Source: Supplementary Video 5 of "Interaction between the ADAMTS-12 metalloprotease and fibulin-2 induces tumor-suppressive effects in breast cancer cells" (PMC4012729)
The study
The authors make stable lines of human breast cancer cells producing the secreted metalloprotease ADAMTS-12, the extracellular matrix protein fibulin-2, or both, and test invasion, migration, mammosphere formation and tumour growth.

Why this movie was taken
It is the control in a migration assay on matrix-coated wells. MCF-7 cells, a poorly invasive line, were transfected with an empty vector and seeded (1.25 x 10^4 per well) in a well coated with type-I collagen, using a Radius 24-well migration kit, which starts with a cell-free area. The label reads "MCF-7_control_type-I collagen". Single panel, greyscale transmitted light, no fluorescent marker; time-lapse on a Zeiss Axio Observer. Straight seams in the image probably come from tiling (not stated). MCF-7 migration was evaluated at 24 h, but no clock, frame interval or scale bar is given for this movie.

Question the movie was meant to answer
How do control MCF-7 cells behave around a cell-free area on type-I collagen, and how much of it, if any, do they cover?

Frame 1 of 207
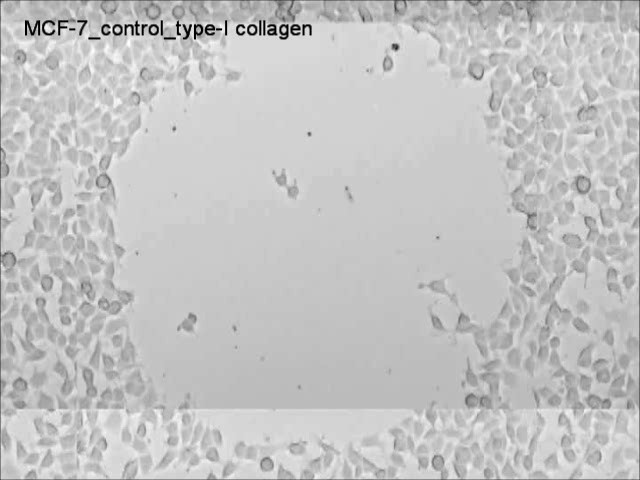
MCF-7 cells are luminal breast carcinoma cells that have kept much of their epithelial character. In other work they hold to neighbours through E-cadherin junctions and grip type-I collagen through β1 integrins, mainly α2β1. At a free edge, such cells can push out actin-driven lamellipodia, form new adhesions and draw followers along through their junctions. The Radius kit normally makes its gap by dissolving a gel spot that kept cells off, so cells should meet open space without a scratch injury. These cells carry only empty vector, so the movie sets the baseline advance on collagen without introduced ADAMTS-12 or fibulin-2. Division and spreading could also fill space, so coverage alone will not equal migration.

At the start, the cells form a crowded sheet of polygonal and short spindle-shaped cells around a large, almost empty area. The sheet is not fully sealed, with open patches behind the margin. Most edge cells lie compact or along the boundary, with few broad protrusions, so no coordinated advance is evident yet. A few cells sit isolated inside the gap, and a small group at the lower right margin extends thin processes into it. Scattered rounded, dark-rimmed cells could be dividing, loosely attached or dying; one frame cannot tell.

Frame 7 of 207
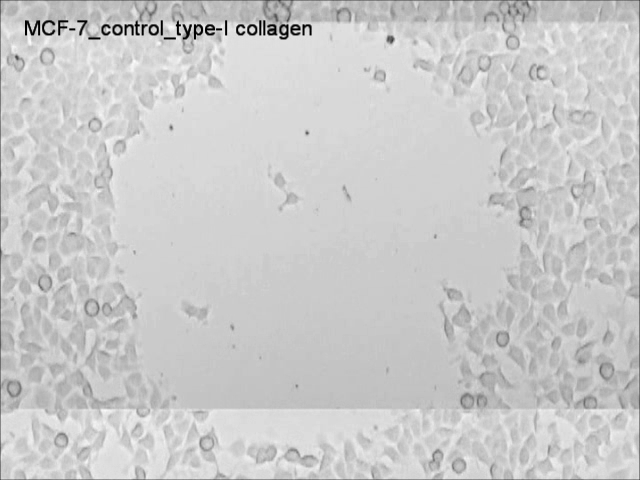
MCF-7 cells are testing the open collagen with short-lived protrusions, but the sheet has not yet advanced as a front: the gap keeps about 97% of its area. On the left margin, an edge cell extends a slender process that is largely gone by this frame, while on the right a few cells now poke past their neighbours. The small group at the lower right margin loses ground: its foremost cell draws in its process, rounds up, then spreads again closer to the sheet. Such reversals probably mean new integrin adhesions fail to mature before actomyosin pulls the edge back, perhaps helped by junctions with neighbours.

The isolated cell at lower left goes from compact to flat and elongated, so the collagen supports adhesion and spreading even without neighbours. Many sheet cells also look broader and paler, consistent with flattening, though focus may contribute. Cells are already dividing: two rounded cells along the lower margin and one in the right sheet each become a touching pair within these few frames, so the sheet adds cells before it moves.

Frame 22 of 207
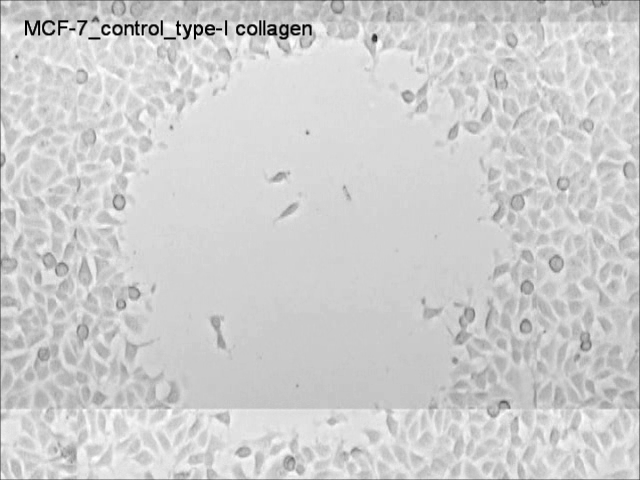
The MCF-7 sheet is now gaining ground unevenly around most of the gap, whose area falls from about 97% to 84% of its start. The upper and upper-right margins advance by about a cell length over collagen that was bare; the left and lower margins gain about half that. Open patches behind the margin have largely filled, so spreading and division are probably relieving into internal space as well as into the gap. Leading cells still behave unreliably: one left-edge cell reaches out, moves its body forward, then falls back among its neighbours, while another below later sends out a long thin process. At lower right, a cell advances again after the earlier retreat. This suggests that adhesion to collagen is dynamic and that cell-cell contacts may restrain escape.

The isolated lower-left cell rounds up, lengthens and becomes two respreading bodies still narrowly joined, most likely a division. The two central cells separate and elongate but travel little. Local proliferation can therefore add coverage without migration from the sheet.

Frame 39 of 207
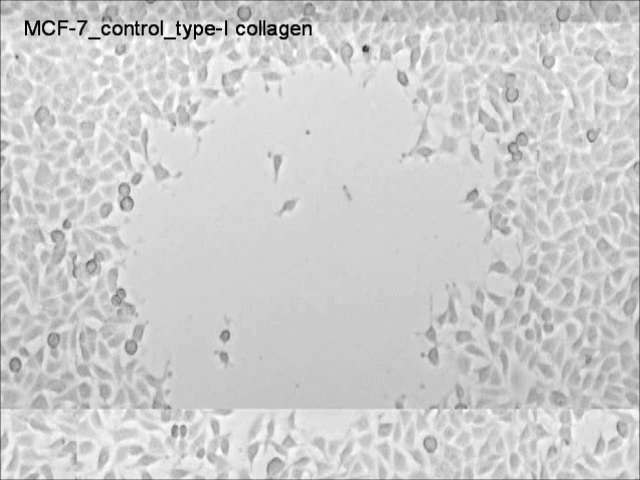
MCF-7 cells now enter the gap both as small strands tied to the sheet and as a broader front along the top. On the upper right, a few cells move out while linked to neighbours by thin processes, arching around bare collagen; a flatter, paler cell then occupies part of the space they enclose. On the upper left, another cell pushes out late, leaving a notch behind it. The links are probably cell-cell junctions under tension, letting leaders pull followers but also limiting escape. The upper margin between these sites advances about a cell length too, and the right and lower margins about half that, while the left margin gains nothing. The gap falls to about three-quarters of its starting area. The long process at lower left is gone, and the lower-right cells shift and reshape more than they advance.

Just behind the right margin, rounded cells become touching pairs that then disappear into the sheet, consistent with division and respreading, so proliferation probably adds cells there. The lower-left pair separates, draws close and parts again, supporting the earlier division reading. The central cells reorient but barely travel, so motility without neighbours is also poorly persistent.

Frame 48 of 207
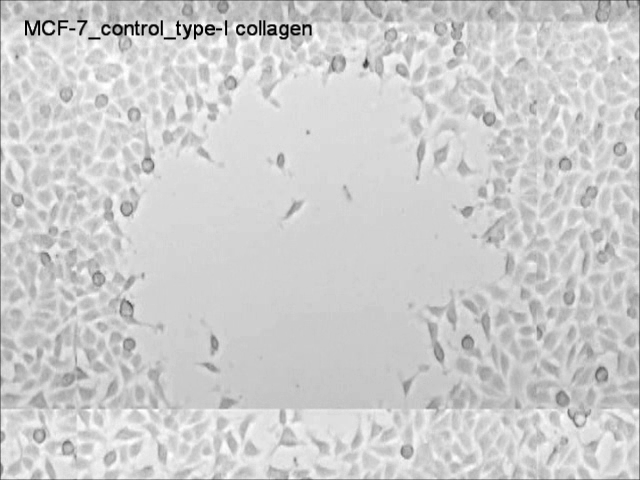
MCF-7 cells are adding to their number while the front moves only slightly; the gap falls from about 75% to 71% of its starting area. In the left sheet, two rounded cells each become a touching pair, then flatten into the layer over only a few frames. These clear divisions strengthen the case that many dark-rimmed cells are mitotic. The daughters spread within the sheet, adding cells and probably some crowding pressure behind the edge.

Edge cells remain exploratory. Near those divisions, a rounded pair at the margin flattens and neighbouring cells send processes onto bare collagen; one draws back, then a long process extends again. On the upper right, the strand resolves into several elongated cells pointing into the gap, so followers can become leaders. On the upper left, the leader rounds up near the margin, trailing a thin fibre, either losing adhesion or entering mitosis.

The right margin gains little. The isolated cells repeatedly round and elongate with small net displacement, so weak persistence cannot be due to neighbour restraint alone.

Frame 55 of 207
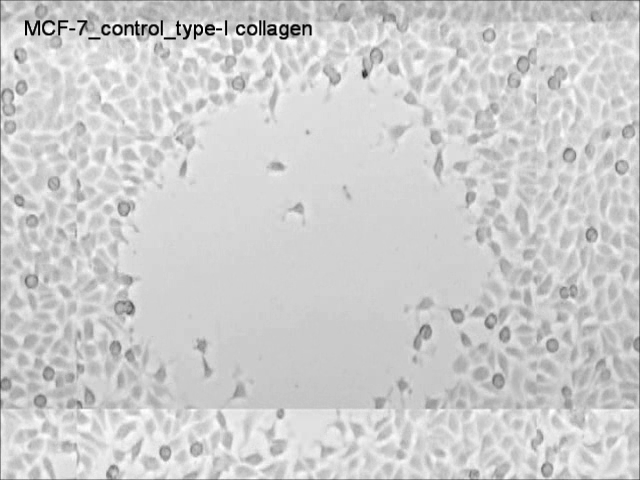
MCF-7 cells at the edge are now stopping to divide, so proliferation interrupts the advance that it also feeds. A rounded cell on the upper margin stays round for several frames and becomes a touching pair, and another at the lower part of the left margin splits and its daughters move apart. Above it on the left, the cell with the long process pulls it in and rounds beside a neighbour that was already round; these two touching bodies differ in size from the start, so they need not be sisters. In other cells, mitotic entry dismantles integrin adhesions (PMC9106588) and builds a stiff actomyosin cortex (PMC3763371), so some of the retractions I earlier put down to failed adhesion may instead have been preparation for division.

Leaders at the lower right also round up, leaving bare collagen behind them. In the right sheet, another cell stays round for most of the interval before splitting.

On the upper right, strand cells and the sheet close over much of the enclosed collagen, and a flat cell reaches farther into the gap. The central cells reshape but barely travel. About two-thirds of the starting gap is still open.

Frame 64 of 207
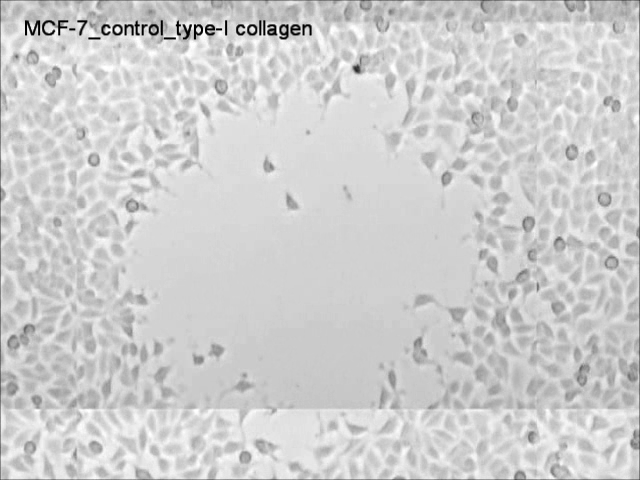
MCF-7 cells are now advancing partly by loosening the sheet. The right margin fills its former notch, but bare patches open just behind it as cells stretch between neighbours. The front there is probably moving faster than followers or new daughters can fill in, so its gain comes from movement and spreading as well as division.

On the upper right, a leader sends a long process to a cell lower on the margin. The process shortens, and that cell shifts toward the leader and rounds up, still trailing a thin fibre. This fits pulling through a cell-cell contact, though the follower could have crawled there itself.

At lower right, two rounded leaders part ways. One splits into two small daughters that begin to respread around bare collagen; the other flattens again as one cell with no visible split, so rounding at the edge does not always mean mitosis. In other cells, partial loss of adhesion alone can cause rounding (PMC10165398). Other rounded cells split and flatten in the right sheet, and the left-edge pair respreads. The isolated cells still barely travel, and the gap falls to a little under two-thirds of its starting area.

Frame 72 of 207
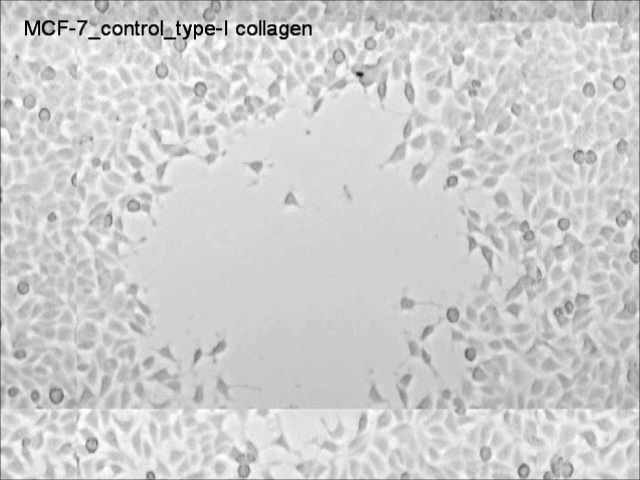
MCF-7 leaders now stretch away from the sheet without breaking free. At lower right, the foremost cell narrows and moves slightly outward as the sheet cell it was linked to rounds up, yet a long thin fibre still runs between them. This suggests their junction outlasts the neighbour's loss of spreading. Nearby, elongated cells form a loose strand around bare collagen.

The upper-right follower respreads and elongates, then rounds again without splitting, so its rounding does not by itself show mitosis. True divisions continue in the right sheet: one cell rounds, stays round for several frames and ends as a touching pair, and the rounded cell near the margin also splits.

One isolated central cell shifts a little toward the upper-left margin as thin processes reach across the space between them. The lower-left pair now sits beside advancing edge cells, so these strays may rejoin the sheet through contact. The right front itself gains little, but the upper and lower-left margins each move in by about half a cell length, and the gap falls to just under three-fifths of its starting area.

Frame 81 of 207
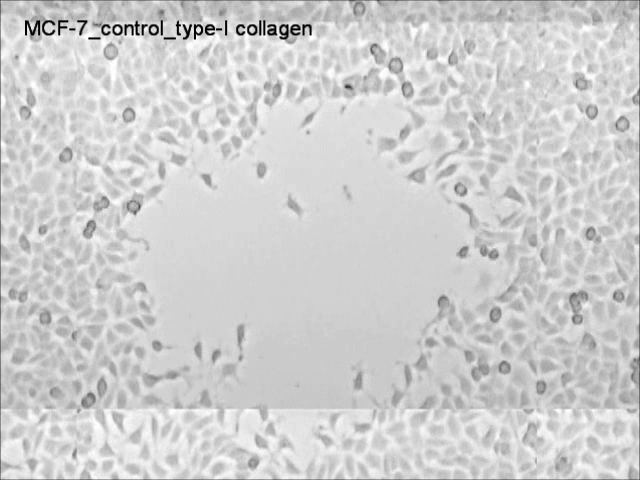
MCF-7 leaders on the right side are losing forward ground as they divide or are drawn back. On the right margin, one elongated leader rounds up, shows a bar-like band across it that may be the metaphase plate, then splits into two small daughters that have not yet respread. The collagen around them is left bare, and the front there has become a deep notch, with a thin strand of stretched cells above it.

At lower right, the sheet cell at the base of the fibre splits while the foremost leader is still spread. The leader then rounds up and quickly returns to the margin. This fits elastic recoil once its collagen adhesions let go, and it strengthens the view that the link restrains escape.

Other rounded edge cells stay unsplit throughout, perhaps delayed in mitosis or weakly attached. On the upper left, the sheet fills inward and one cell moves out beyond its neighbours, but the nearby stray rounds up without rejoining. The upper and lower-left margins still gain nearly half a cell length, so the gap shrinks to about 55% of its starting area despite these losses.

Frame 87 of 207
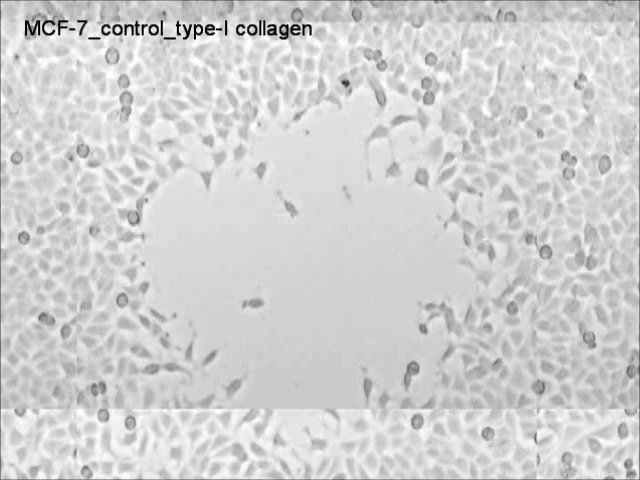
MCF-7 daughters respread at the right edge and recover some of the collagen lost during rounding. The small pair there flattens into angular cells, a rounded neighbour above splits and respreads, and a very thin, pale cell extends into the notch. Once mitosis ends, new integrin adhesions probably let spreading resume.

The rounded cell at the lower-right margin, probably the leader that snapped back, splits too, and its daughters soon send out processes. Its recoil may therefore have begun with mitotic loss of adhesion, rather than pulling through the link alone. Below it, another leader draws out a taut strand from the margin, then rounds up, leaving bare collagen behind.

On the upper right, the strand thins into long fibres between separated cells as bare collagen opens behind them, so cohesion is loosening without much forward gain. The upper-left stray respreads near the sheet. At lower left, one of the stray pair lets go of the edge cells it had touched, rounds briefly without splitting, and crawls nearly two cell lengths into the gap, so a cell can leave the margin and travel alone. Just over half of the starting gap remains open.

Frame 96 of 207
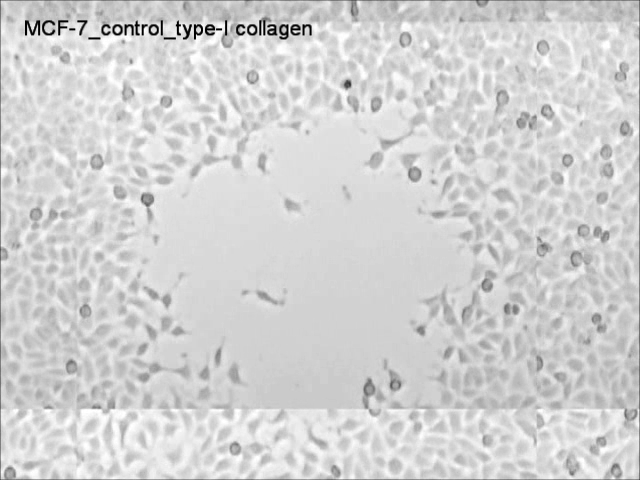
MCF-7 cells keep trading reach for recoil, yet the margin gains about half a cell length at the top and lower left and slightly less on the left, right and bottom. On the upper right, which barely moves, the long fibres retract and the strand cells draw closer to the sheet. One rounds up and stays unsplit, while neighbours cover some bare collagen at the top of the gap. At lower right, a marginal cell stretches far along the edge while tethered to the cluster above, then shortens again. This probably reflects adhesion giving way under cortical and junctional tension.

The lower-left stray rounds briefly, then elongates with processes at both ends and no visible split. Such rapid rounding fits transient detachment better than mitosis. By contrast, a cell just behind the right margin stays round almost throughout, with a central bar, probably a metaphase plate, before becoming a touching pair. Duration and outcome therefore help separate the two kinds of rounding.

The advancing upper-left edge closes on the nearby stray, whose neighbours now lie right beside it. Late on, a cell sends a long process from the right front. Half of the starting gap remains open.

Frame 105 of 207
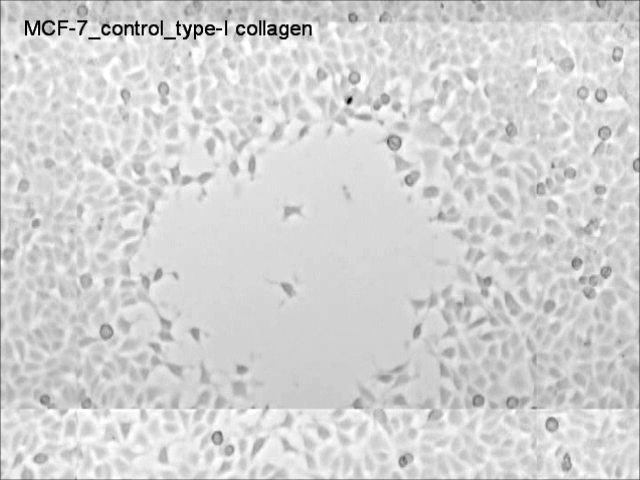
MCF-7 cells are smoothing the upper and right edge of the gap by local spreading and division, and the gap falls to about 45% of its starting area. On the right front, the long process seen earlier retracts almost at once, yet neighbours close ranks into a more even margin. Cells also cover the bare pocket at the top of the gap, and the upper-left stray links to its new neighbours and lines up with them, so it has effectively joined the edge.

Two cells near the right margin show how division feeds the edge. One, initially elongated, rounds up, then splits; a neighbour that was already round splits at about the same time, and their daughters are respreading by the end. On the upper right, the last elongated strand cell is drawn back toward the margin and rounds up, with a faint central band suggesting mitosis, but has not split. The rounded cell beside it darkens, then starts to flatten without a clear division.

At lower right, rounded cells respread into elongated leaders around bare collagen, and a similar strand forms on the left. The upper central stray turns multipolar in place, while the lower one drifts about a cell length as it reshapes, probably without a stable front.

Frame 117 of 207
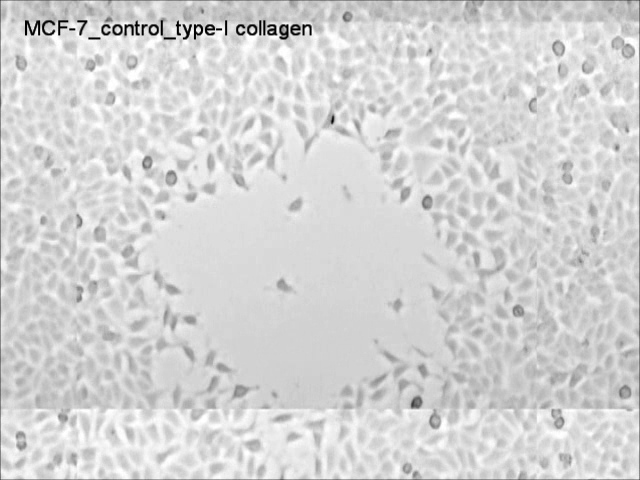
One MCF-7 leader has now separated from the sheet. At the lower-right margin it moves inward over bare collagen, stretches, then becomes multipolar with no visible link behind it. Its junctions or tethers have probably given way, so cohesion slows escape without always preventing it. Nearby, pale edge cells extend into the gap while a bare pocket opens behind the front and a curved cell stretches around it, again suggesting tension within the sheet.

At the upper right, the former strand cell that had rounded up with a faint central band stays round, becomes a touching pair and then respreads, confirming that it was in mitosis. The older rounded cell below it flattens early, and two small cells soon lie in its place, so it probably divided too. A spread neighbour then rounds up, as do two upper-left edge cells. Several divisions in the right sheet add daughters.

The lower central stray sends out a long curved process, then loses it, and both central strays barely travel. The margin moves in on nearly all sides, most at the upper right, leaving about two-fifths of the starting gap.

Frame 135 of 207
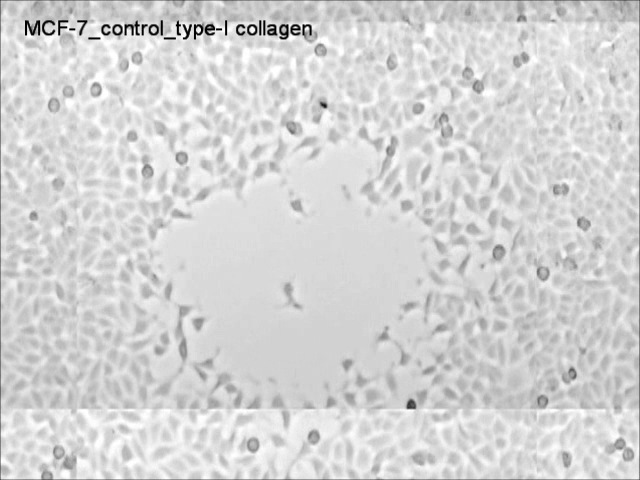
MCF-7 cohesion has reclaimed its escaped leader. The cell that had separated at lower right elongates, sits against the right margin midway through the interval, then reaches out again while linked to neighbours, so its separation was only temporary. Either it crawled back or the advancing edge caught it; new cell-cell contacts probably hold it now. Beside it, stretched cells arch around a bare pocket, extending the front faster than they fill it.

Division keeps supplying the upper-right edge. The marginal cell that was already round splits early; another rounds up, stays round for most of the interval and ends as two touching bodies, while several cells behind become pairs. Neighbours below push into the gap, narrowing the entrance to the top pocket. By contrast, a very dark rounded cell at the lower-right margin never splits or respreads, so it may be arrested or dying.

The lower central stray repeatedly elongates and contracts, the upper one changes shape, and neither travels far. The right side of the margin gains close to a cell length, about twice the left side, leaving a third of the starting gap.

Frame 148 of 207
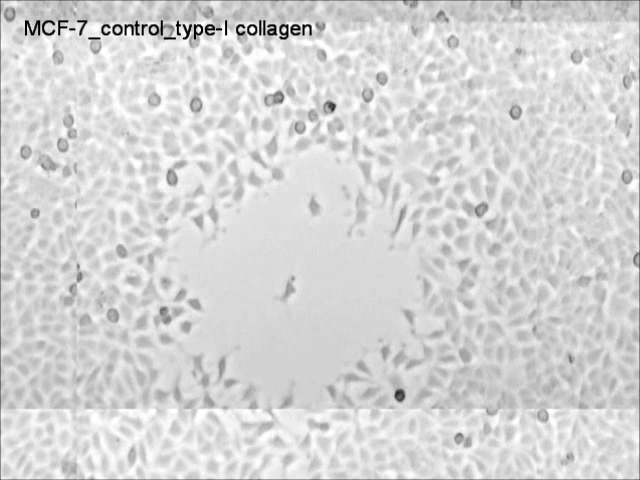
MCF-7 cells are narrowing the gap from several sides, as divisions behind and at the margin combine with outward spreading. On the upper left, two rounded cells split early and their daughters flatten. Neighbours at the edge then spread inward and one extends a long thin process, while bare collagen opens behind them, so the front again moves faster than it fills in.

On the left margin, a spread cell rounds up, splits and begins to flatten within the interval. Below it, another stays round longer and becomes a touching pair only at the end. Mitosis probably pauses these edge cells, then supplies two that can spread.

At lower right, cells fill much of the earlier pocket, although a smaller one opens above. The very dark cell shifts slightly but still neither splits nor respreads. On the upper right, a pale cell and elongated neighbours reach inward. The upper central stray drifts slightly toward them; the lower one keeps changing shape with little travel. The gap remains open.

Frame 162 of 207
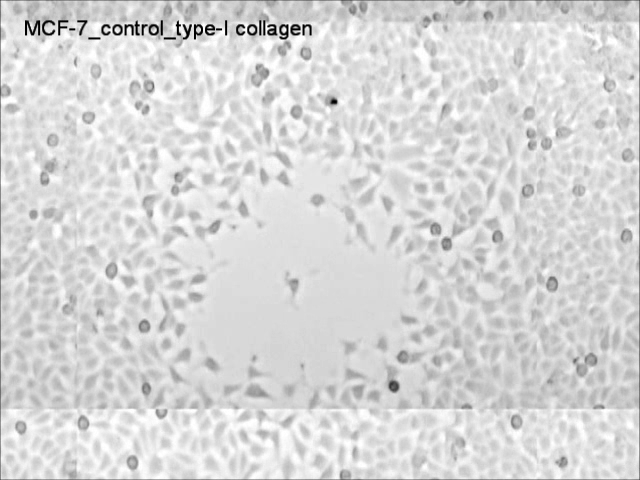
MCF-7 cells briefly recruit a stray into the advancing edge. As the upper-left and upper-right margins approach, the upper central stray spreads and becomes joined by thin processes to both, bridging bare collagen and partly enclosing a pocket at the top of the gap. By the end it has rounded up, and its link to the upper-left side is no longer clear. Contact can therefore form quickly, but probably gives way if junctions or collagen adhesions have not matured; early mitosis could also explain the rounding.

The left margin fills its notch as spread cells move up beside the recent daughters, and the lower margin also gains as cells form a more continuous edge over bare collagen. On the upper left, successive long processes extend and retract while neighbours edge inward. A cell behind them, round for most of the interval, finally becomes a pair, again fitting mitosis.

The very dark lower-right cell still neither divides nor respreads, and the lower central stray reorients with little travel. With gains on nearly every side, the gap drops from about 30% to under 25% of its starting area.

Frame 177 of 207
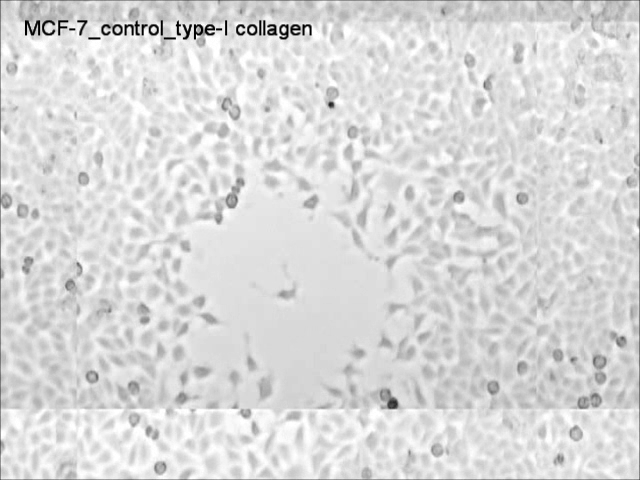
MCF-7 cells now hold the upper stray within the edge. It stays compact early, then spreads as one cell beside the upper-right margin and remains there as neighbours close in above it, covering much of the former pocket. Its respreading without division means its earlier rounding was probably only a brief loss of adhesion.

The left and upper-left edges meanwhile lose some ground. A leader there throws out a curved process, then withdraws it and rounds up. Two neighbours soon round beside it, and at least two of the three become pairs without yet respreading. This again fits mitosis trading reach for new cells.

At the lower margin, a rounded cell splits and flattens quickly, while another divides on the lower right. The very dark cell remains unchanged. The right front edges inward, its leaders linked by thin strands.

The remaining central stray extends several long, divergent processes yet barely travels, consistent with protrusion lacking stable polarity. Gains on the right and top are cancelled on the left, so the open area hardly changes, at a little under a quarter of its start.

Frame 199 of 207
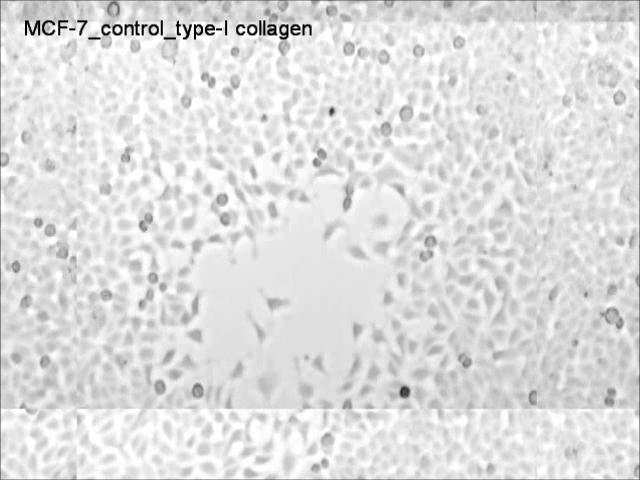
Another MCF-7 leader now leaves the sheet. At the lower margin, a cell first extends a long thin process, then moves its body steadily inward until it lies close to the central stray, with little visible connection behind it. The leader does most of the travelling while the stray keeps reshaping in place, so contact between them could begin without directed migration by the stray. For now its collagen adhesions probably resist recoil.

The recruited upper stray rounds up at the edge, stays round for several frames, then splits into two daughters that respread within the margin. A cell captured from the gap can thus add progeny to the front. The upper-left margin recovers: the paired daughters flatten and neighbours cover bare collagen, consistent with respreading after mitosis. On the upper right, cells push inward, but bare pockets open behind them around a broad, pale cell. Another edge cell there elongates, rounds and becomes a touching pair, so local loss of spreading probably helps open the space.

On the lower right, a leader holds its forward position, while the very dark cell remains undivided. The gap shrinks to about a fifth of its starting area.

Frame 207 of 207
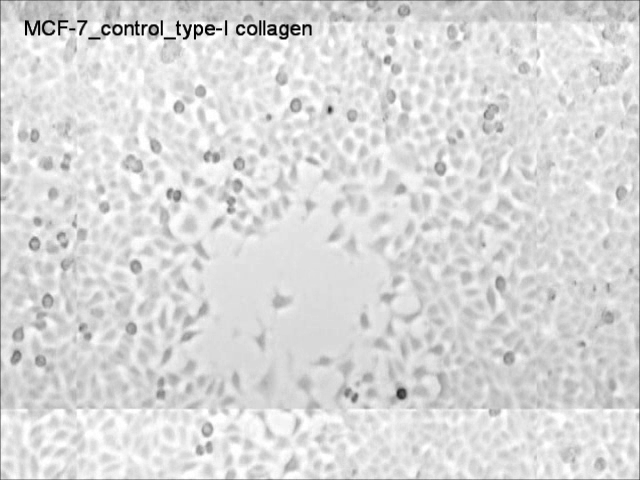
MCF-7 cells end the movie still short of closing the gap, with edge divisions and respreading adding modest ground. On the upper right, the edge pair respreads into a strand linked to a leader, and cells cover much of the bare collagen there. This fits new daughters restoring the front. The lower-margin leader reaches toward the central stray, then shortens and slips slightly back without lasting contact, so its hold on collagen is not firm.

Two rounded lower-left cells divide, the earlier pair flattening quickly; rounded cells on the upper left and lower right also split. Bare pockets open behind the right margin, where stretching probably outpaces filling. The very dark cell never divides or respreads, favouring arrest or death.

Overall, control cells reduced the collagen gap to a little under a fifth of its starting area through cohesive spreading, unreliable leaders and proliferation. Without blocking division, this movie cannot apportion their contributions.

